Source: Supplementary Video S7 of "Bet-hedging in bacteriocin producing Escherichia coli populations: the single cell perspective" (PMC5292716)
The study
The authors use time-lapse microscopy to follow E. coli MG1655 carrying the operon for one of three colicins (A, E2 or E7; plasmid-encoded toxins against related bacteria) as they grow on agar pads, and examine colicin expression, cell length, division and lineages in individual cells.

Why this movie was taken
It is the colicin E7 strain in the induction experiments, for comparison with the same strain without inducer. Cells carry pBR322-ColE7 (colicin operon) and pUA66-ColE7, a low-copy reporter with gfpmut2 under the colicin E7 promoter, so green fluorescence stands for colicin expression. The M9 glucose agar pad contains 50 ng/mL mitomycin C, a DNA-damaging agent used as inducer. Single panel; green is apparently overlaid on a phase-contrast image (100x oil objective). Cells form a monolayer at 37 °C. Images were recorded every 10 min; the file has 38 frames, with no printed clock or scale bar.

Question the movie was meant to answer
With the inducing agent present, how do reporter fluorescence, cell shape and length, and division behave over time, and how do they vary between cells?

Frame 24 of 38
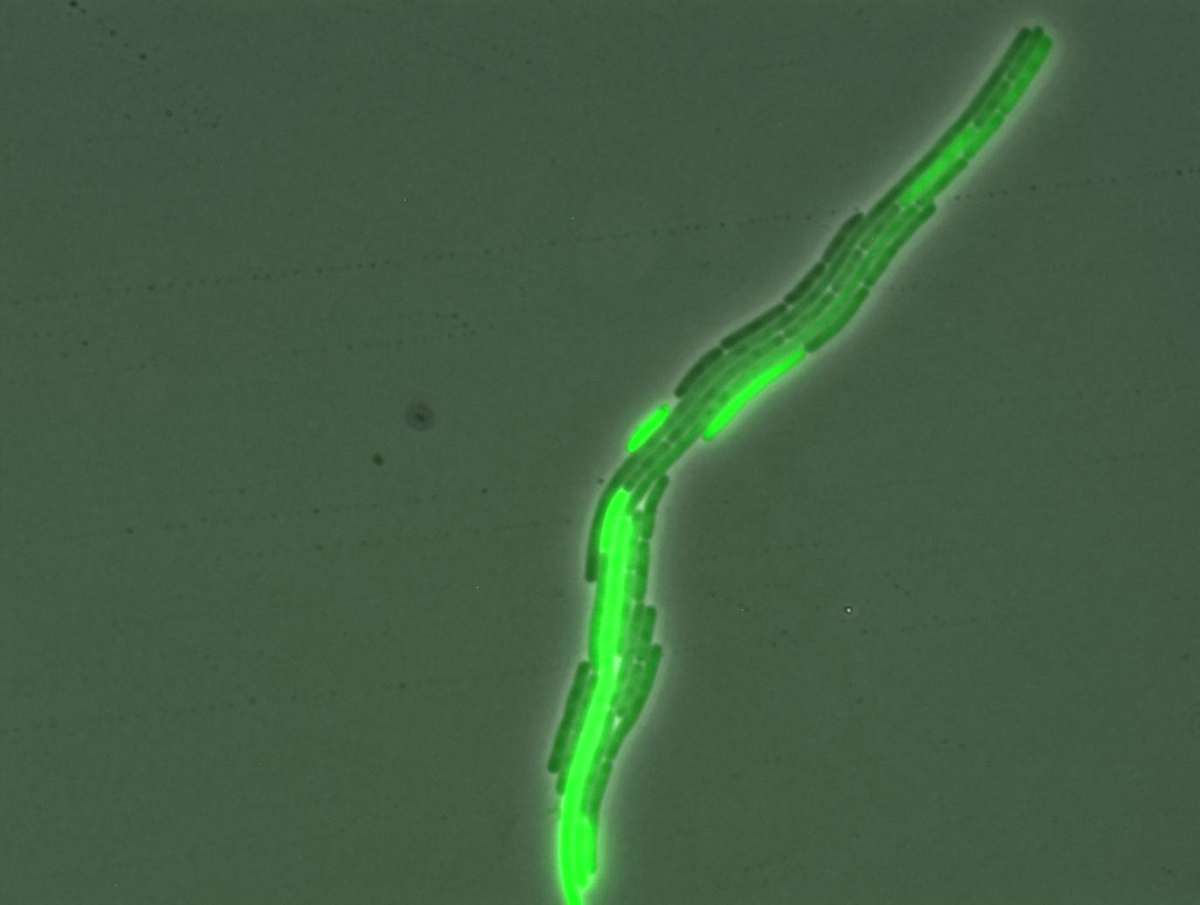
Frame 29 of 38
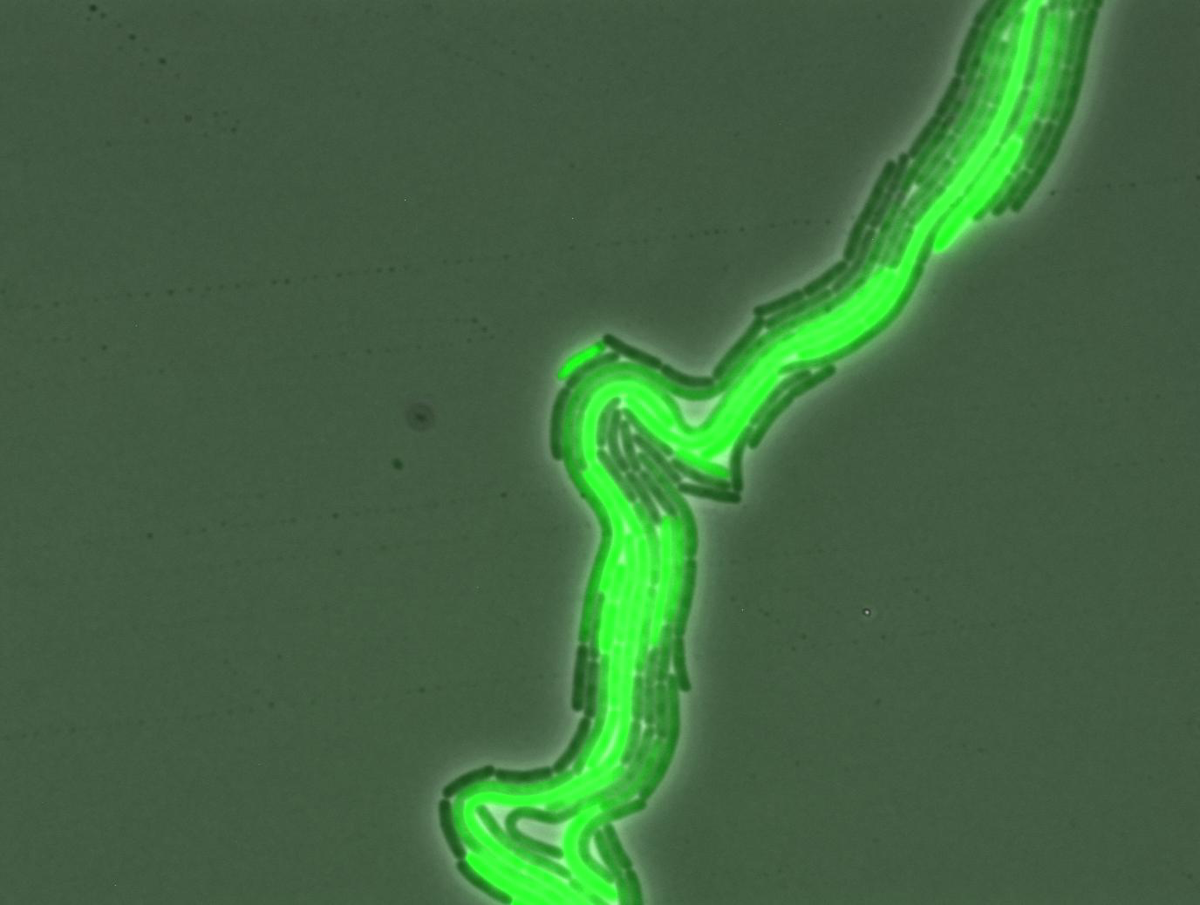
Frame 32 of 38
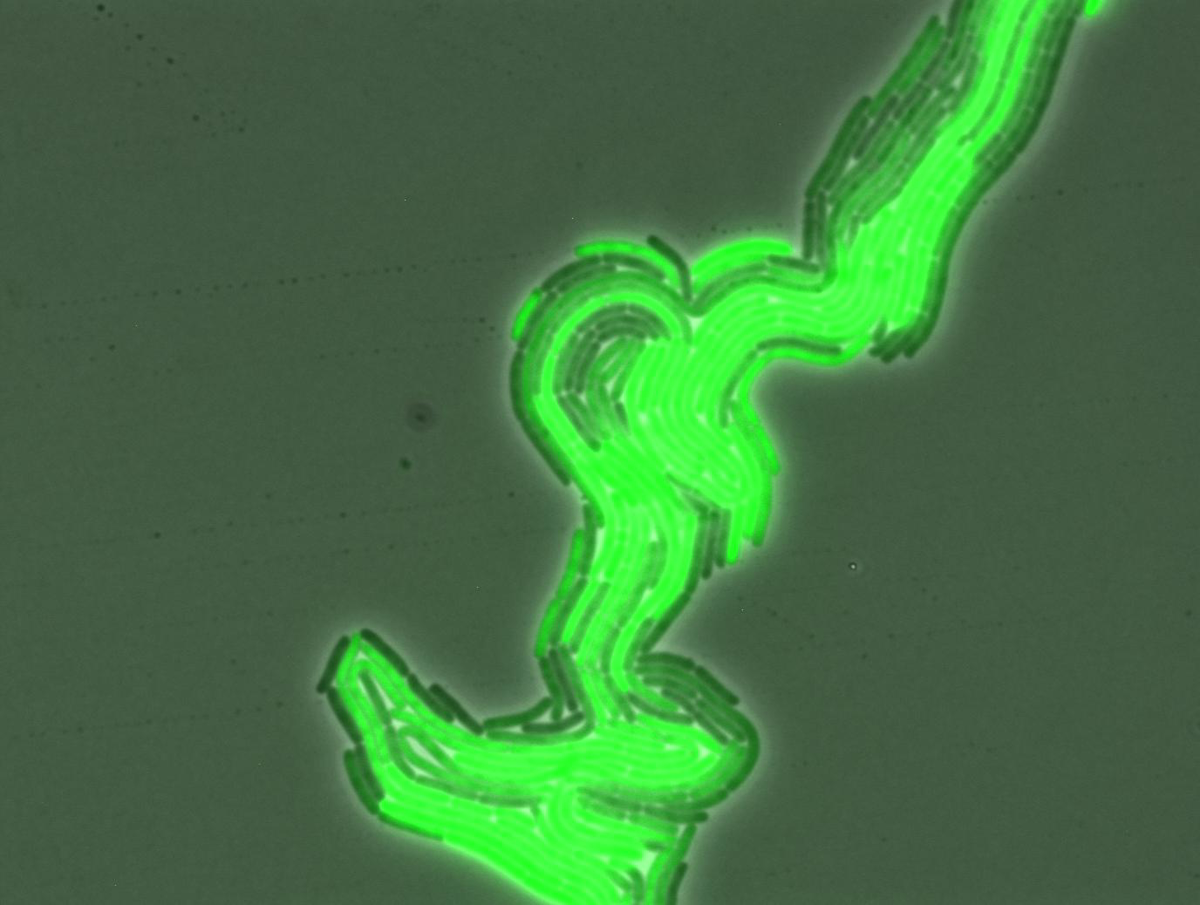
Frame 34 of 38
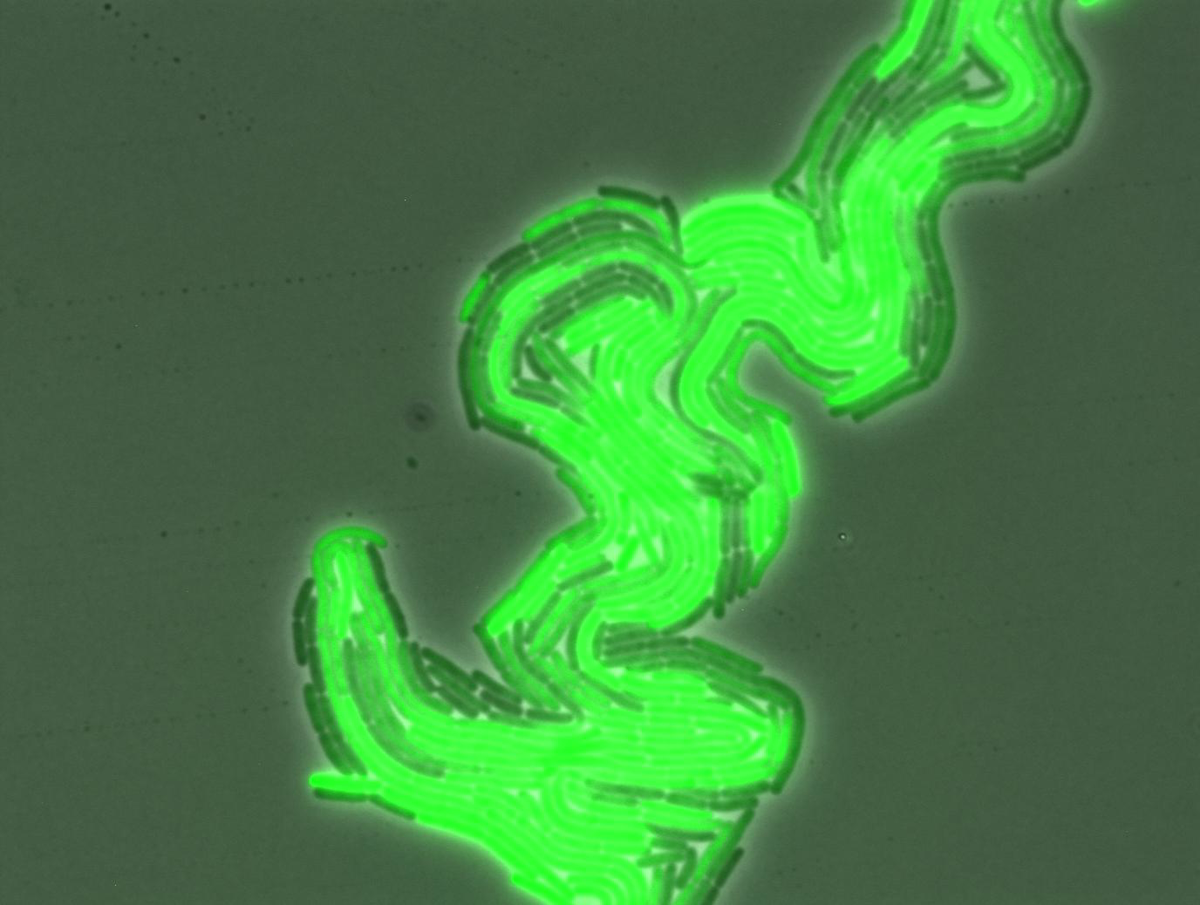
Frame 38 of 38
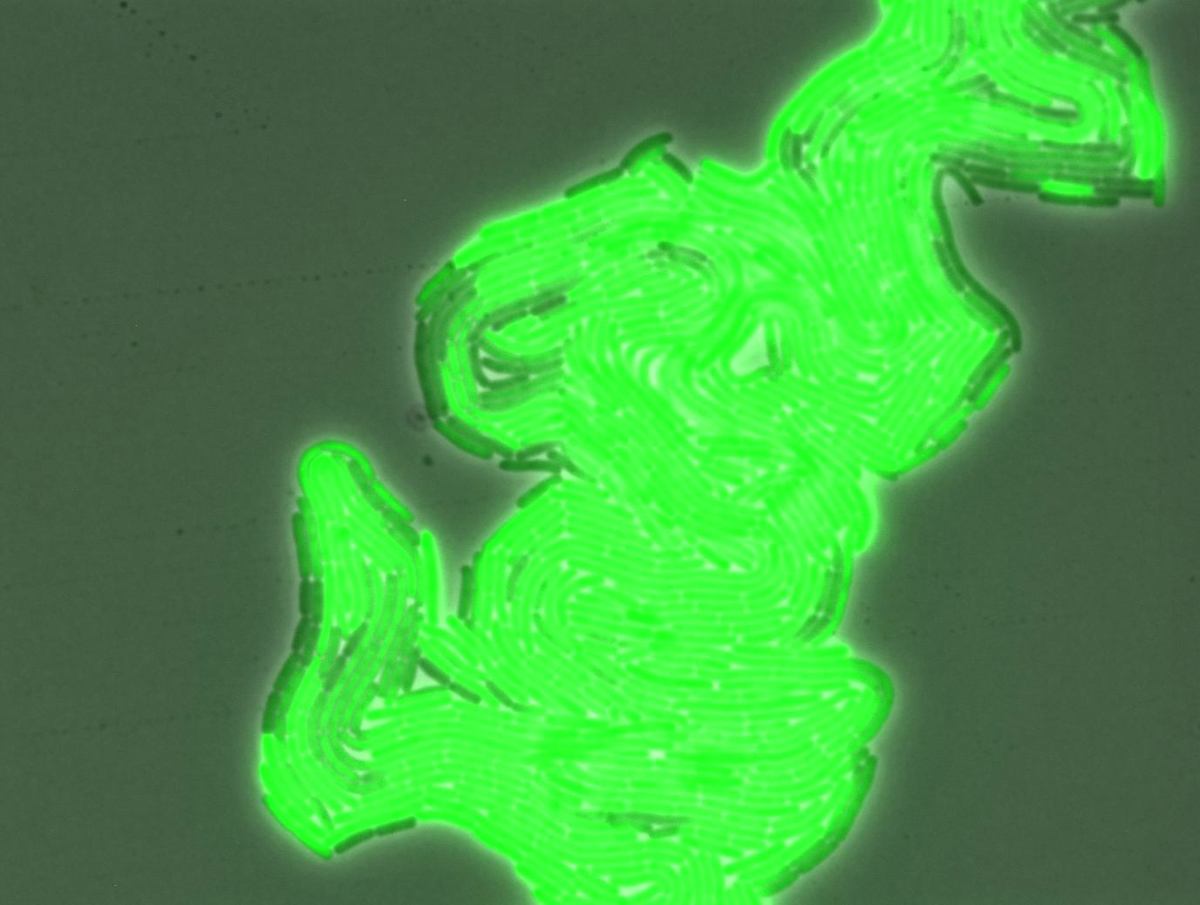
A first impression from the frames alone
The last wave of colicin-promoter activity is fast and nearly colony-wide, and could include autoinduction by the colony's own DNase toxin. Seen: for hours cells switch on patchily and file by file, but between frames 34 and 38 most remaining dim files inside the rim turn bright, whatever their depth, and the outermost cells are the main exception. Knowledge: colicin E7 is a DNase. Autoinduction through SOS has been reported for a DNase-colicin producer, and a fixed mitomycin C dose would not obviously give an accelerating, density-linked wave. Inference: a few producers hidden by overlap or outside the view may release toxin that adds to DNA damage in imperfectly protected neighbours. The notes considered only drug, crowding and starvation. Glow from saturated, overlapping cells also contributes.

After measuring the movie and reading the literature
Most dim toxin-reporter cells light up late together
In the last half hour of one movie most still-dim cells inside a drug-treated colony switch on their toxin reporter; the brightening is real, but its cause is untested, and delayed drug-triggered switching is enough to explain it without cells poisoning each other.

The deciding test cannot be run: no movie shows drug-treated cells with an E7 or E2 reporter but no toxin genes. What follows concerns one colony.

Seen: between frames 35 and 38 the bright fraction of the mitomycin C-treated E7 colony rises from 0.57 to 0.80. More than 30 pixels from the edge, dim area falls by about 65% while the colony grows; the outer 15 pixels stay mostly dim (0.14 bright). This is not just glow: in frames 36-37, a quarter of dim pixels more than 20 pixels from any bright one cross the threshold. Glow is nevertheless strong, and 65% of pixels are clipped at the end.

The speed-up is less certain. Deep switch-on peaks at 0.24 per 10 minutes (0.10-0.36), overlapping an earlier burst at frames 31-32 (0.06-0.19) that is partly a display step. Only 6 of 23 dim patches converted mostly in the peak step and 0 of 7 in the next. Frames 34-35 are a pause.

Untested: the cause. Toxin is not needed. In PMC4353708, the nearest paper, at the same drug dose, nearly all colicin E2 reporter cells switch on within five hours, and a strain that cannot make toxin responds similarly up to the peak. Delayed drug induction is therefore my best explanation (60%). I first added slowing growth as a helper, but this is only partly supported: expansion of dim cells dropped during the pause and was higher, not lowest, in the peak step, and slow growth may follow from expression, since induced E7 expressers divide in about 51 against 26 minutes (Fig S2).

The other movies cut both ways. The E2 colony with drug shows an even fuller wave; the colicin A colony with drug does not, and E7 and E2 colonies without drug become dense without one. So 2 of 2 DNase-toxin colonies with drug show it and 0 of 1 pore-former colony. That fits autoinduction, but also promoter differences: E7's promoter binds the LexA repressor more weakly than colicin A's. Against autoinduction, almost no bright pixels are lost after frame 31, though small lysis events had no positive control, and the source names E2 as the autoinducer. Flat hazard with distance in the peak step argues against a short-range front, not against a well-mixed toxin.

The source reports that all drug-treated cells were brighter; its induction figures, S1 and S2, show length and doubling time only. What is new is small: late, near-complete switching in a packed E7 colony with a dim rim.

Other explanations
1. Autoinduction by released E7 DNase adding to drug damage (about 15%). Needs: release, and a toxin-dead control; neither tested. For: wave in 2 of 2 DNase-colicin + drug colonies and 0 of 1 pore-former + drug colony, where the positive fraction (f>60) falls from 0.32 (f100) to 0.16 (f135); E2 autoinduction is published; dim cells far from bright ones switch too, as a diffusing toxin would give. Against: promoters differ, E7 SOS boxes binding LexA more weakly than colicin A's; no loss of bright cells seen from f31 (0-1.3%), though lysis of a few cells has no positive control here and could be hidden or off-view; the source names E2 the autoinducer and reports lysis rare, although it mentions lysis in an uninduced E7 lineage. Flat hazard with distance (0.21, 0.22, 0.27 in f36-37) argues against a short-range front only.
2. Crowding or starvation acting with the drug (about 40% that it shapes timing; overlaps the best explanation). For: rim spared; in S5 the wave goes with the multilayer front (seen, not measured). Against: not sufficient in S6, S3 or S1; dim-cell expansion is not lowest at the peak step.
3. Glow, clipping and overlap only (about 8%). For: large halo, 65% clipped. Against: conversion >20 px from bright pixels, falling dim area.
4. Display change alone (under 5%): excluded at f37-38, contributes at f31-32 and perhaps f36-37.
5. Outgrowth of bright lineages: rejected, dim area falls in absolute terms.

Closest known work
Nearest: PMC4353708 (opened): E2 operon reporters, single cells, same mitomycin C dose; nearly all switch on within five hours, and a toxin-free strain is similar up to the peak. Left as new: only that an E7 reporter colony on agar shows late near-complete switching inside with a dim rim. 
PMC7372221 (opened): states DNase colicins including E2 autoinduce among clonemates; dense E2 colonies beside a foreign DNase-colicin strain. Differs: E2, competitor toxin, no mitomycin C wave. 
PMC2994835 (opened): E7 and colicin A reporters, RecA dependence, weaker LexA binding for E7; no drug time course. 
PMC4482635 (abstract only): AsnC for the nuclease colicin E8, IscR for pore-formers. 
PMC5292716 (source, opened).

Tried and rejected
Slowing as the simple trigger: weakened, because dim-cell expansion fell before the wave and was not lowest at its peak step. Hazard against local bright fraction: underfilled bins; its f36-37 values fall (0.30, 0.22, 0.05) as neighbours get brighter, against a local contact effect but weak. In several earlier steps hazard was higher close to bright cells (f29-30: 0.24, 0.06, 0.04), which glow, shared lineage or local spread could all give. Early steps with high reverse rates (f24, f27) not relied on. Brightness compared only within movies: scaling differs, and S1 is briefly bright colony-wide (f>60 0.89 at f15, 0.05 at f25) without drug, cause unknown, so population-wide brightness can arise otherwise. Searches found no direct E7 autoinduction test.

